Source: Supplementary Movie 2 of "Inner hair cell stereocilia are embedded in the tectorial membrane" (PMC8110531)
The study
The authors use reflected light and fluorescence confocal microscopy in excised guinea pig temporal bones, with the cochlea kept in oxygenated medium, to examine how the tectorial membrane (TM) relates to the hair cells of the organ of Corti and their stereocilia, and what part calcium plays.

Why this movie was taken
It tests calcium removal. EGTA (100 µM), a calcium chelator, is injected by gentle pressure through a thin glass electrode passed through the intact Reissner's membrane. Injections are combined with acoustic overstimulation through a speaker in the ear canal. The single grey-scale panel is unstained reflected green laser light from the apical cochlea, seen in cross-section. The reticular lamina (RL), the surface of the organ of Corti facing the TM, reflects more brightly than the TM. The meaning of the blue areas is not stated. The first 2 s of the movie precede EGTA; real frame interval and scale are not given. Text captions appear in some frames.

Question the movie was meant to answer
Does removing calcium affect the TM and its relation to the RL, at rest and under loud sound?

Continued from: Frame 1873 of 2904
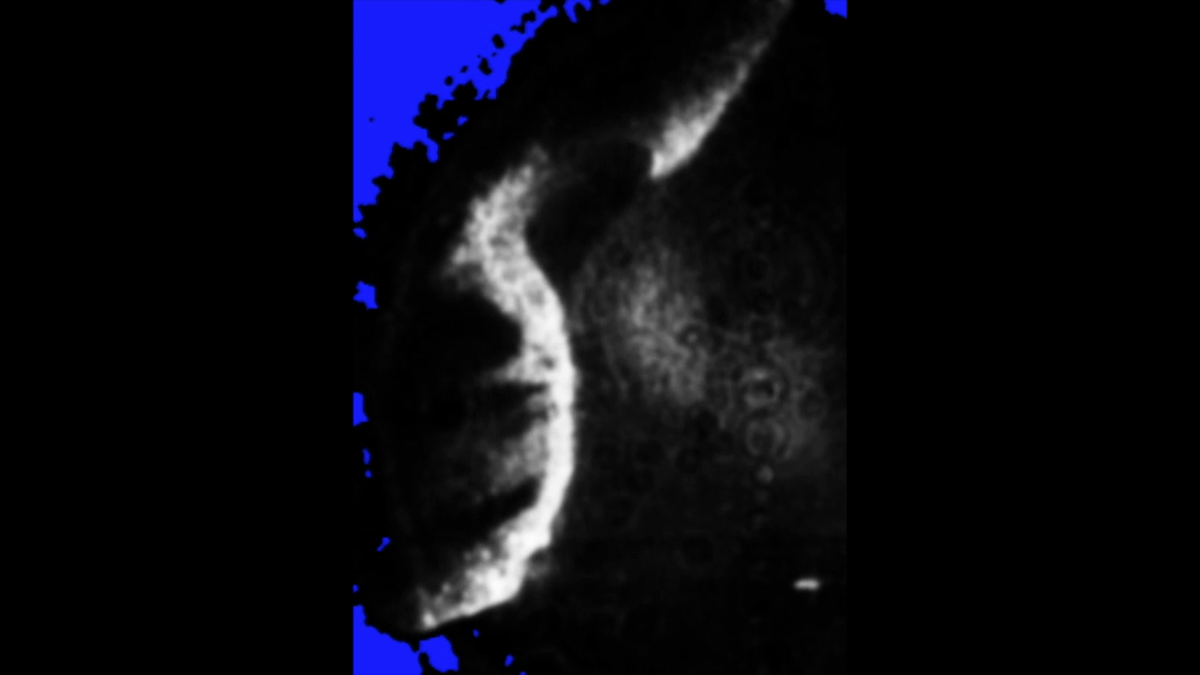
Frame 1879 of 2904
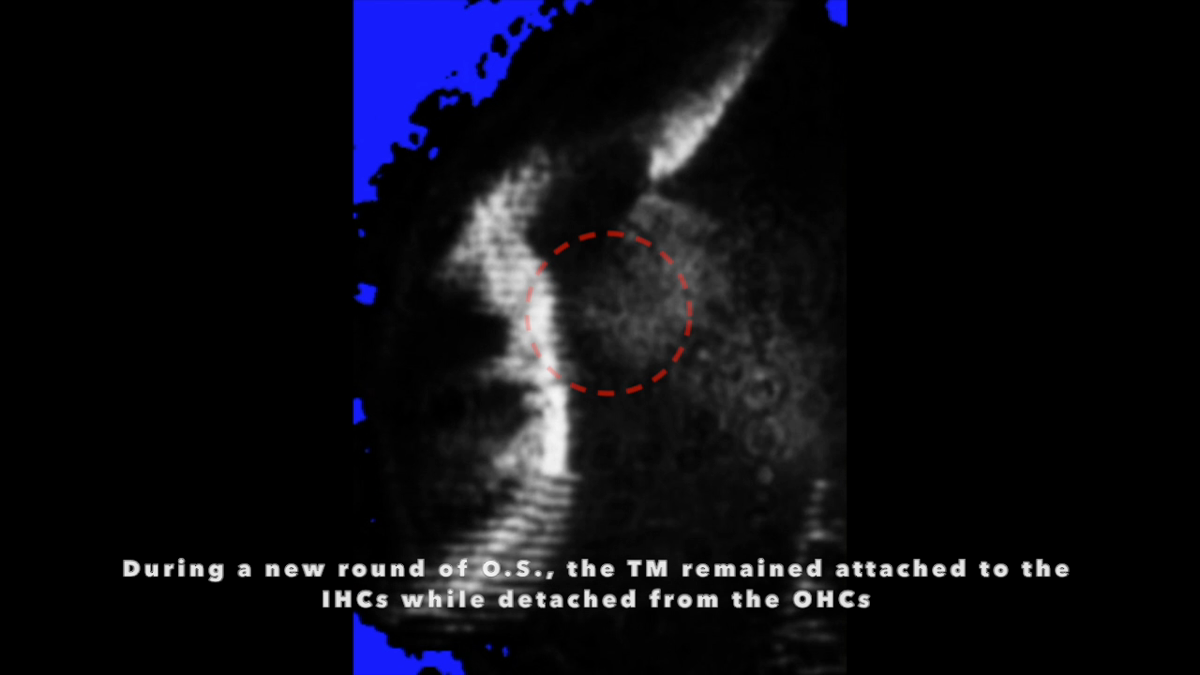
Loud sound drives the organ of Corti again, and the tectorial membrane (TM) does not swing far into scala media this time. With the outer hair cell links already broken, vibration there can no longer tug it directly, so mostly fluid motion and its limbal attachment act on it. The RL turns comb-like and moves away from the TM at once, most clearly over the outer hair cells. Sustained contraction of the organ probably begins here: in the study's companion movie, loud sound without EGTA quickly drew the organ of Corti toward the basilar membrane. The gel then dims and spreads, and its narrow neck at the limbus reappears. Strain in the soft network or a sound-induced shift of the optical section could explain this.

The caption says the TM stays attached at the inner hair cells. The thin edge that reached the RL has blurred, and only dim gel lies between core and RL, so contact here is unresolved. Over the outer hair cells the gap clearly persists.

The strong comb begins on the same scan line as streaks in scala media, so stimulus timing during the scan, rather than greater outer RL motion, may set that boundary.

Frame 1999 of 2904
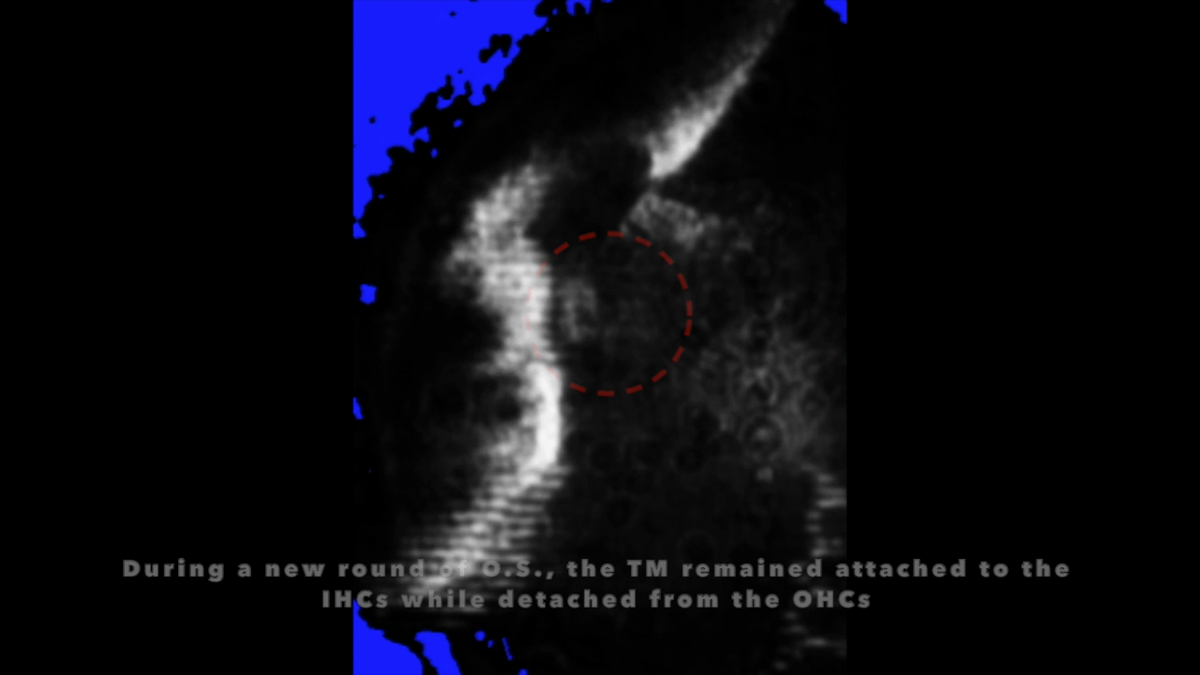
The organ of Corti contracts progressively under the continuing sound: the vibrating RL draws away from scala media, most of all at its outer end, and the dark fluid space beneath that end is squeezed. The same happens with loud sound and no EGTA in the study's companion movie, so calcium removal is not needed for it. Other work links such contraction to outer hair cells loaded with calcium by the sound, though this movie does not show cell calcium.

The tectorial membrane (TM) meanwhile comes apart optically: its middle loses almost all its reflectivity, leaving a dense stub at the limbus and a small patch of gel beside the inner hair cell region. The patch gathers and moves toward the RL as the RL retreats, with faint strands briefly trailing from it, then holds its place. A calcium-depleted network could be stretched between the limbal anchor and a remnant held near the inner hair cells. But most of the TM also fades during sound in the companion movie and then returns, so blurring or a shifted section is at least as likely, and tearing is not established.

The patch supports the caption's retained inner hair cell contact: only a thin, dim strip lies between it and the RL, and that strip is brighter than open endolymph. Over the outer hair cells the gap stays open.

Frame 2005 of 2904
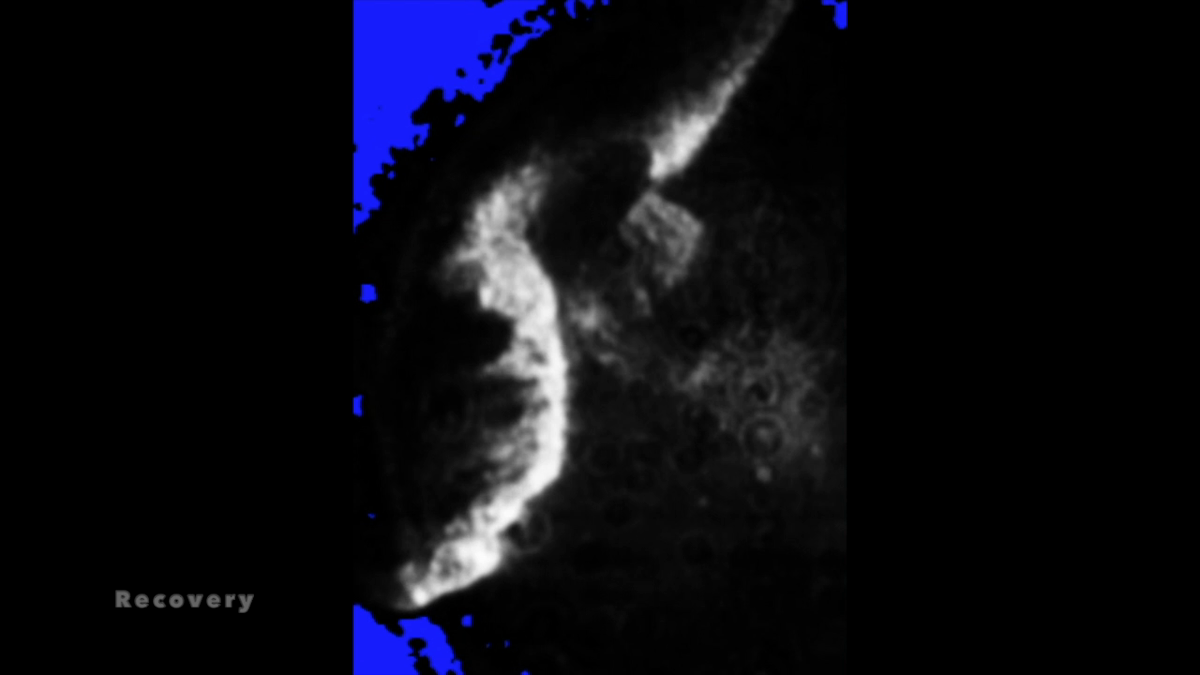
The organ of Corti stops vibrating as the sound ends, and the RL at once regains a smooth, continuous surface from the inner hair cell region to its outer edge, so the comb came from motion during the scan and this overstimulation has not visibly broken the cell sheet. The organ stays contracted, however. Its outer RL lies well back from where it was before the sound, and the dark fluid space beneath, probably the outer tunnel, has shrunk to about half. A change that outlasts the vibration is a real change of shape, not a scanning artefact.

The TM does not recover at once either, despite the "Recovery" caption. It remains a dense stub at the limbus and a ragged patch by the inner hair cells, but broken strands now reappear between and beyond them. That is too abrupt for a gel to rebuild, so vibration or a shifted optical section probably hid some of this material, which weakens the case for tearing between them.

The strip between the patch and the RL is dim but clearly brighter than open endolymph, so thin gel probably still reaches the inner hair cells, although links are not resolved. The wide gap over the outer hair cells persists, so their lost coupling outlasts the sound.

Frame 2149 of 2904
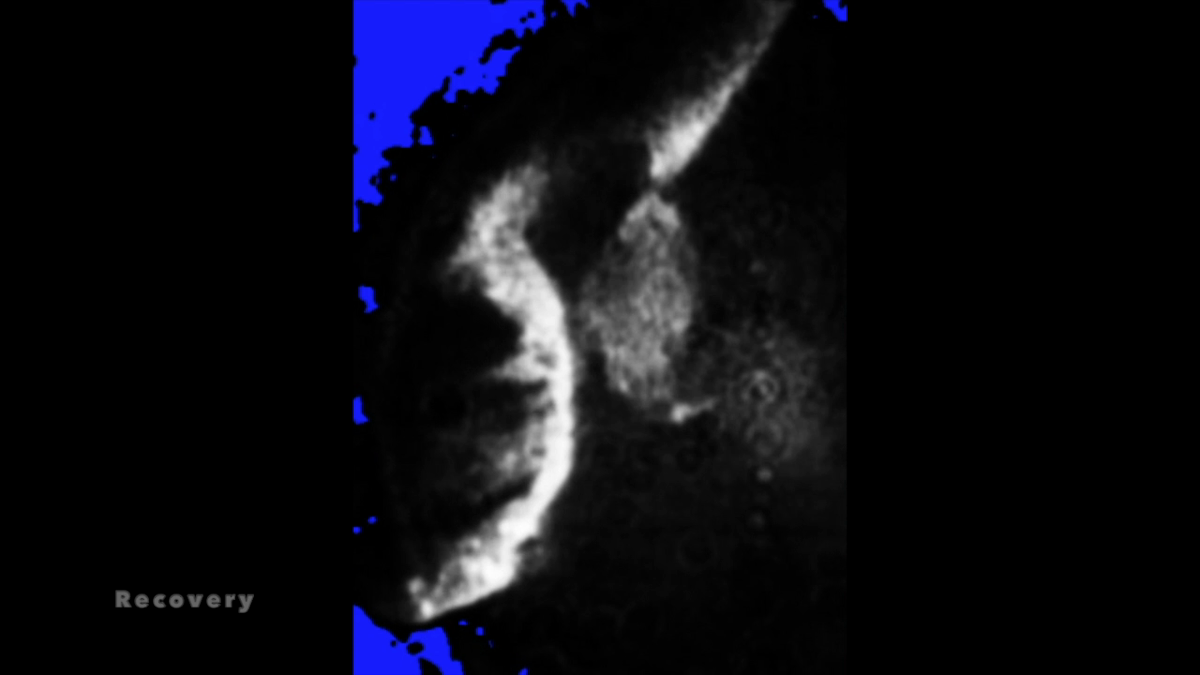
The TM regains a single, continuous body after the sound: gel fills the space between the limbal stub and the patch by the inner hair cells early in the interval, then its coarse strands merge into an even texture and the change nearly stops. This return in place argues strongly against tearing of the TM's middle. The network was probably dilute, or out of the section, and has recondensed as EGTA dispersed and calcium returned; some refocusing may contribute.

The organ of Corti relaxes from its contraction over the same time: the RL drifts back toward scala media, quickly at first and then slowly, and the dark fluid space beneath its outer part reopens most of the way.

The TM's shape does not recover. It hangs from the limbus as an oval with a bright tag at its free end, perhaps a collapsed marginal strand. Beside the inner hair cells, a short bridge of dim gel spans from the oval to the RL, so apparent contact persists there. Just beyond, over the outer hair cells, the gap is as dark as open endolymph. The gel can thus re-form without re-coupling to the outer hair cells, whose stereocilia are probably unattached.

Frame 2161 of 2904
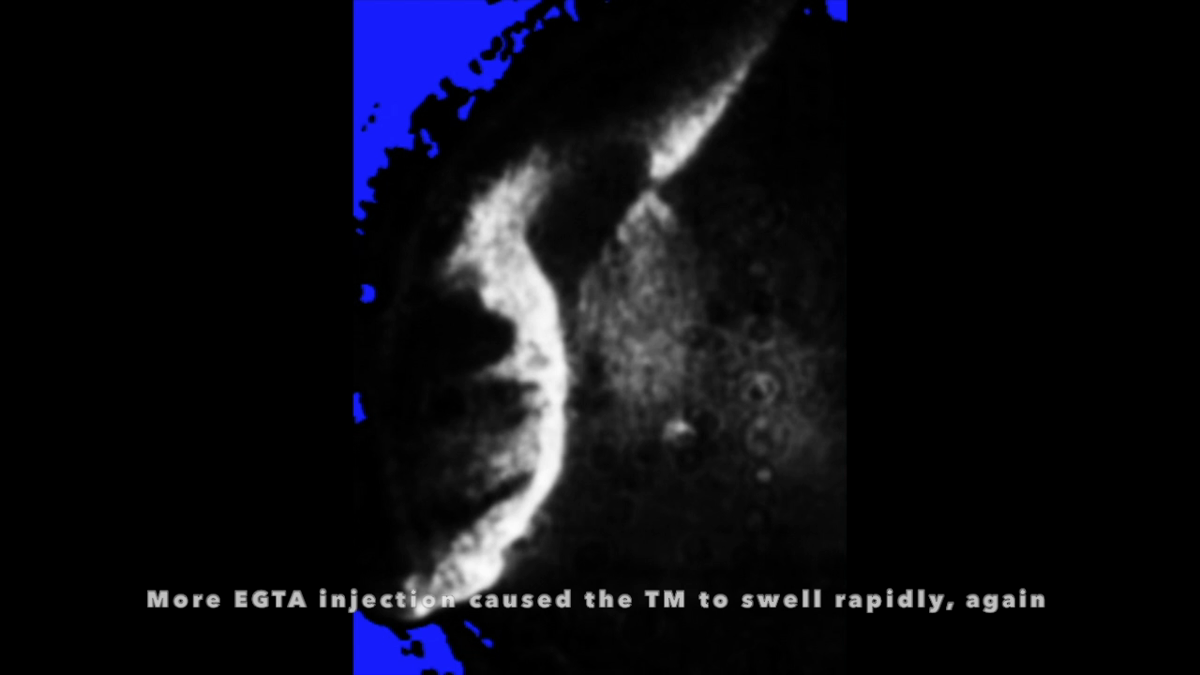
The TM loses density a third time: its body goes from an even gel to a pale, patchy haze, mostly late in the interval, as the caption announces more EGTA. The limbus and RL stay bright, so water entering the calcium-depleted network explains this better than focus alone. A gel that has lost its outer hair cell contact still responds, which suggests that the sensitivity lies in the TM itself.

Expansion is only beginning, so the caption's rapid swelling is not yet established. The free end blurs and the bright tag moves steadily away from the limbus, as if the gel is lengthening, perhaps because its outer edge is no longer held.

The RL again retreats from scala media, probably under injection pressure, but this time the TM barely follows on either face, so the gap over the outer hair cells stays open. Beside the inner hair cells some dim gel still spans the space. The contrast with the earlier joint movement supports lost outer hair cell coupling, although swelling could mask some following and fluid drag is weaker across a wider gap.

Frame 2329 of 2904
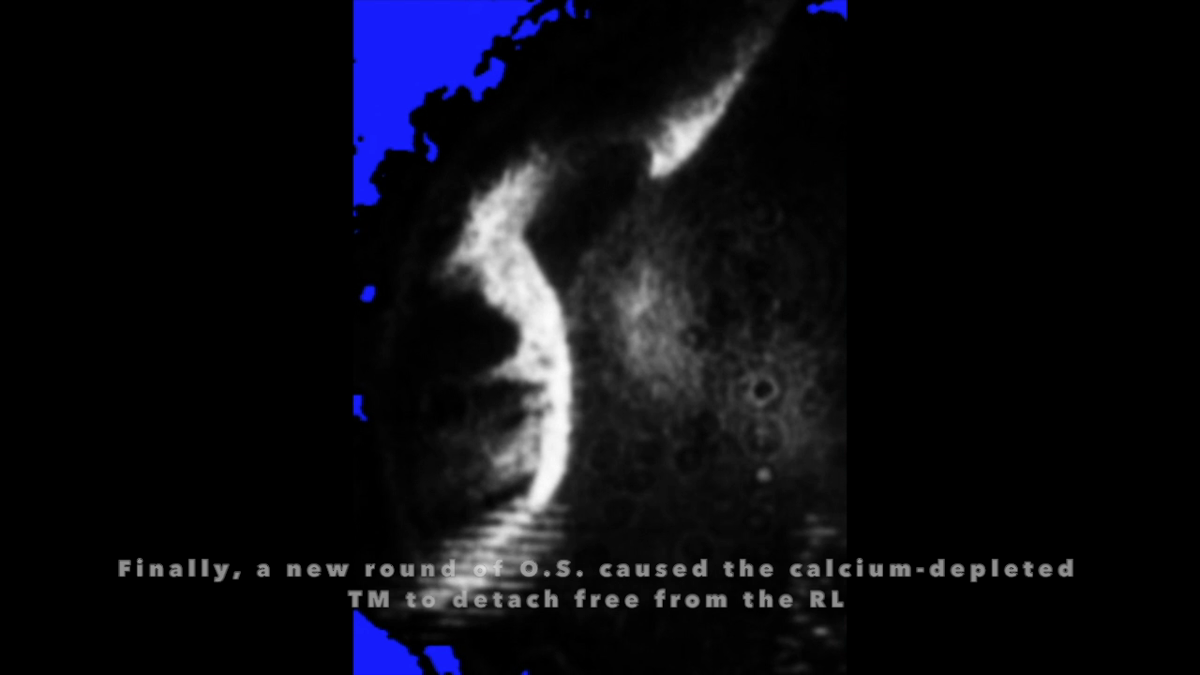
The TM swells for a third time: early in the interval its body gives way to a small, denser core inside a broad, pale margin, and then it holds nearly steady. This repeats the second response to EGTA, again suggesting that water dilutes the surface matrix most while a tighter central network resists. The neck at the limbus fades from view, but the core does not drift away, so a tether too dilute to reflect probably survives. The bright tag disappears; it may have dispersed or left the section.

The pale margin now curves from the limbus to the RL near the inner hair cells, so the gel still reaches the cells there, though such dilute contact need not mean intact links. The RL creeps back toward scala media after its injection-time retreat.

Sound has only just restarted. The RL's comb begins beyond the level of the core, so the core was probably scanned before the vibration started, and its unchanged position does not yet test how well it is held. The complete detachment announced by the caption is not yet visible. Any stereociliary coupling over the outer hair cells remains unlikely.

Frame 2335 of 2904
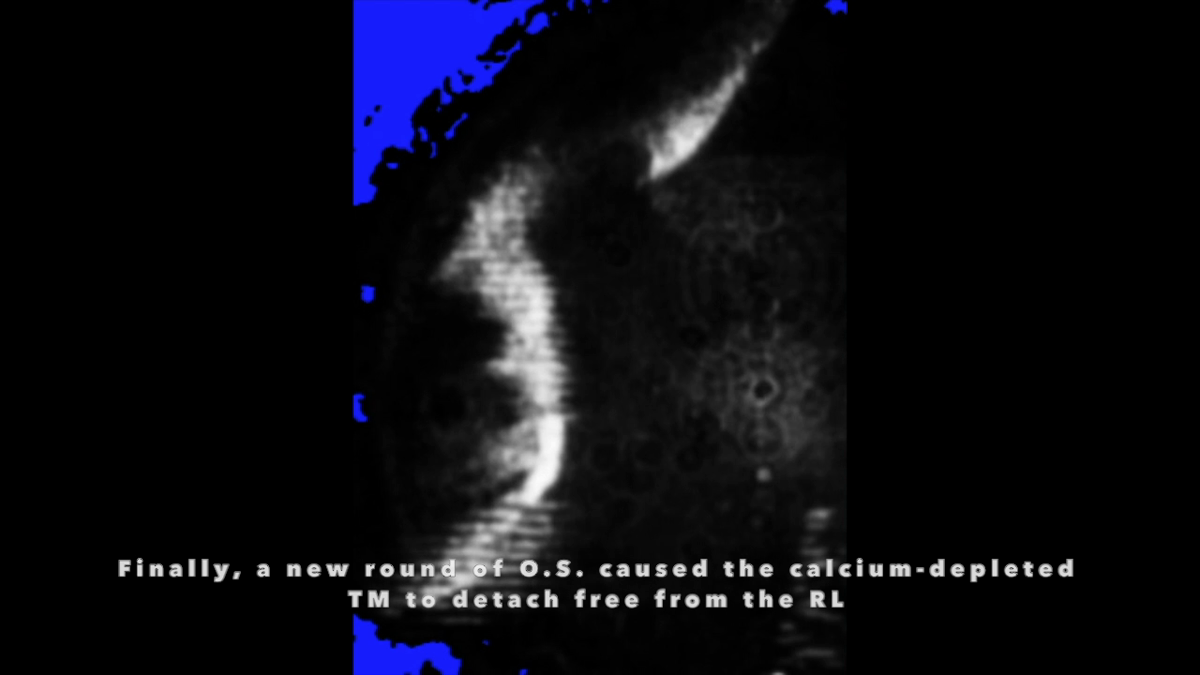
The last of the TM leaves its place opposite the hair cells as the loud sound takes hold: within a few frames its dense core and pale margin vanish, including the part that had curved to the RL near the inner hair cells. With calcium depleted, that contact was probably touch or a few weak links, which vibration could easily break. Only faint haze remains beside the limbus on the scala media side; it may be gel swung away on its tether, or background reflection.

The RL now vibrates along most of its length and sits farther from scala media, yet remains continuous; the organ of Corti is probably starting to contract again, as in the previous sound. Loud sound has hidden gel that later reappeared, both here and, without EGTA, in the study's companion movie. Blurring or a shifted section could therefore explain part of this loss, so complete detachment needs a quiet frame to confirm it.

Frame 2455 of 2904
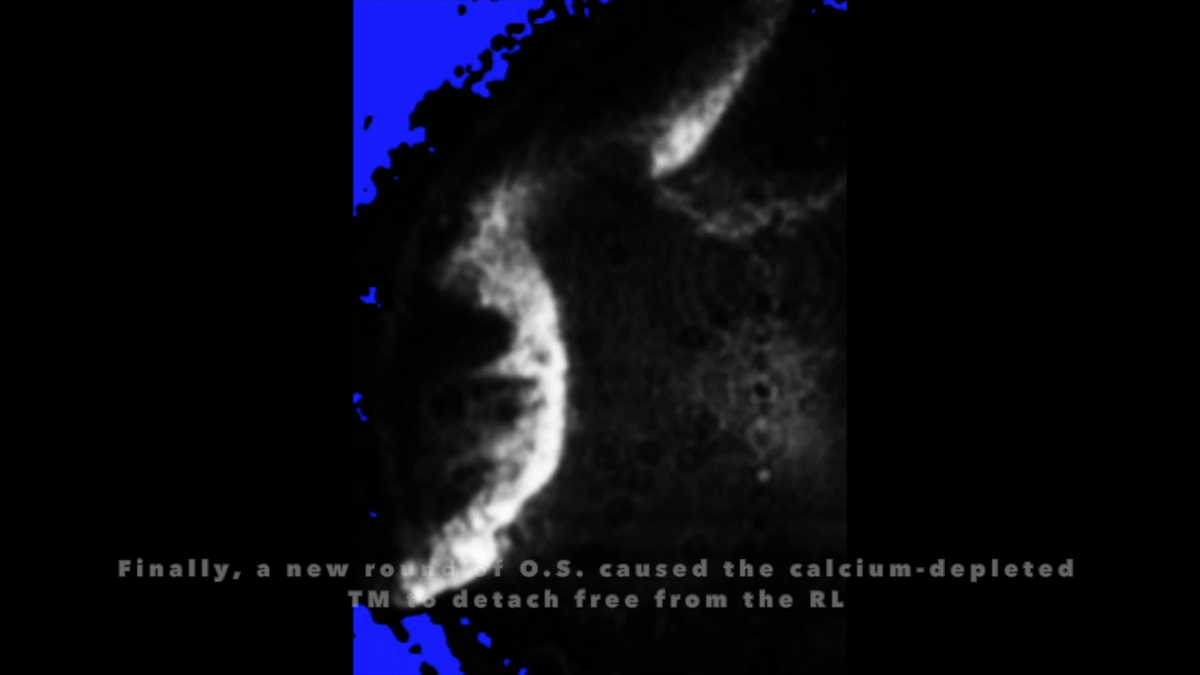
The TM is now confirmed as detached from the hair cells. The sound has stopped, the RL is again smooth and continuous, and yet no gel reappears opposite either the inner or the outer hair cells. Vibration blur therefore cannot explain the loss, although some gel too dilute to reflect, or outside the section, could remain.

The TM stays attached to the limbus. While the sound continues, the haze there gathers slightly, and when it ends, a thin, broken strand springs into view, arching from the limbal lip far into scala media. This supports the haze being swung-away gel rather than background reflection. The strand is probably the edge of a dilute, displaced TM, or a collapsed remnant of its fibres. Collagen at the limbus thus seems to outlast calcium depletion and loud sound, whereas the links to the hair cells do not.

The organ of Corti has contracted again. Through the sound the RL draws farther from scala media, and in the quiet its outer part still lies back, with the fluid space beneath it much narrowed. The cell sheet looks unbroken, but its stereocilia have probably lost their mechanical partner; their own condition is unresolved.

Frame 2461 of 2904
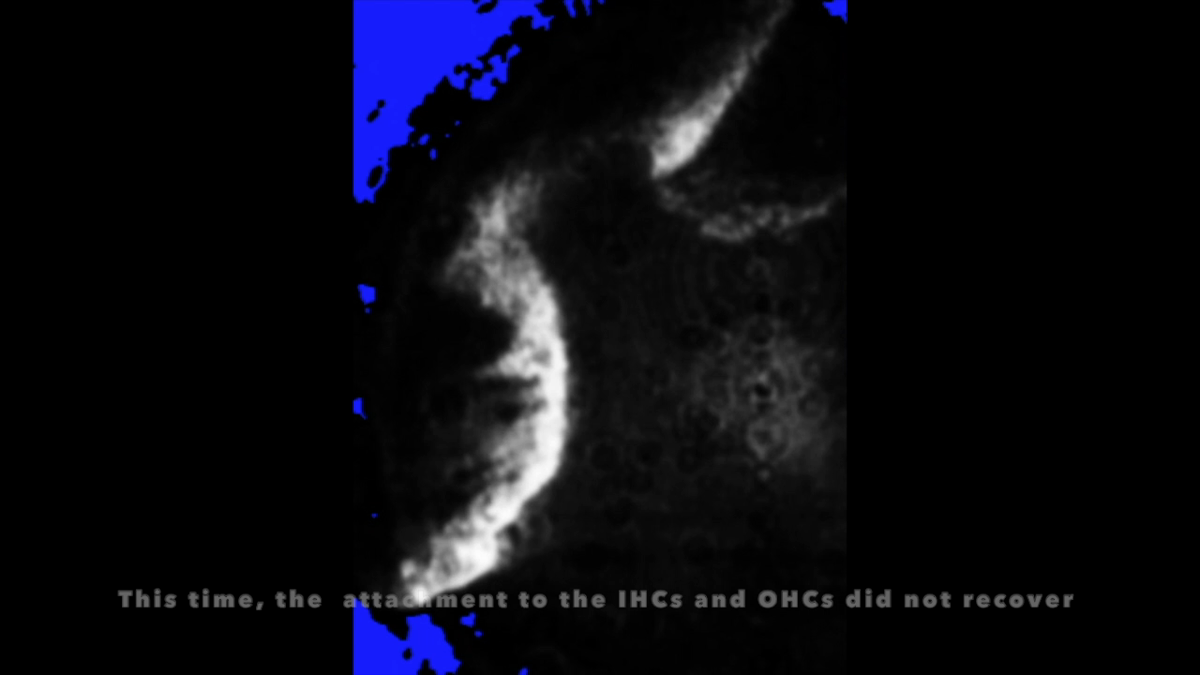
The TM stays detached from the hair cells, held only at the limbus, and little else changes over these few frames. Its thin, broken strand still arches from the limbal lip into scala media. The part beyond the lip looks slightly denser and flatter, perhaps as a slack, dilute gel settles after the vibration, but no part of it moves toward the RL. After the first detachment the core swung back quickly as the sound stopped; nothing so quick happens here, which may mean a softer or folded network, but the interval is too short to exclude a slow return.

The caption says attachment to both the inner and outer hair cells did not recover. The clear space along the whole RL agrees so far, but again too briefly to show that the loss lasts. The RL stays smooth and begins to move back toward scala media, most at its outer part, so the contracted organ of Corti is already relaxing.

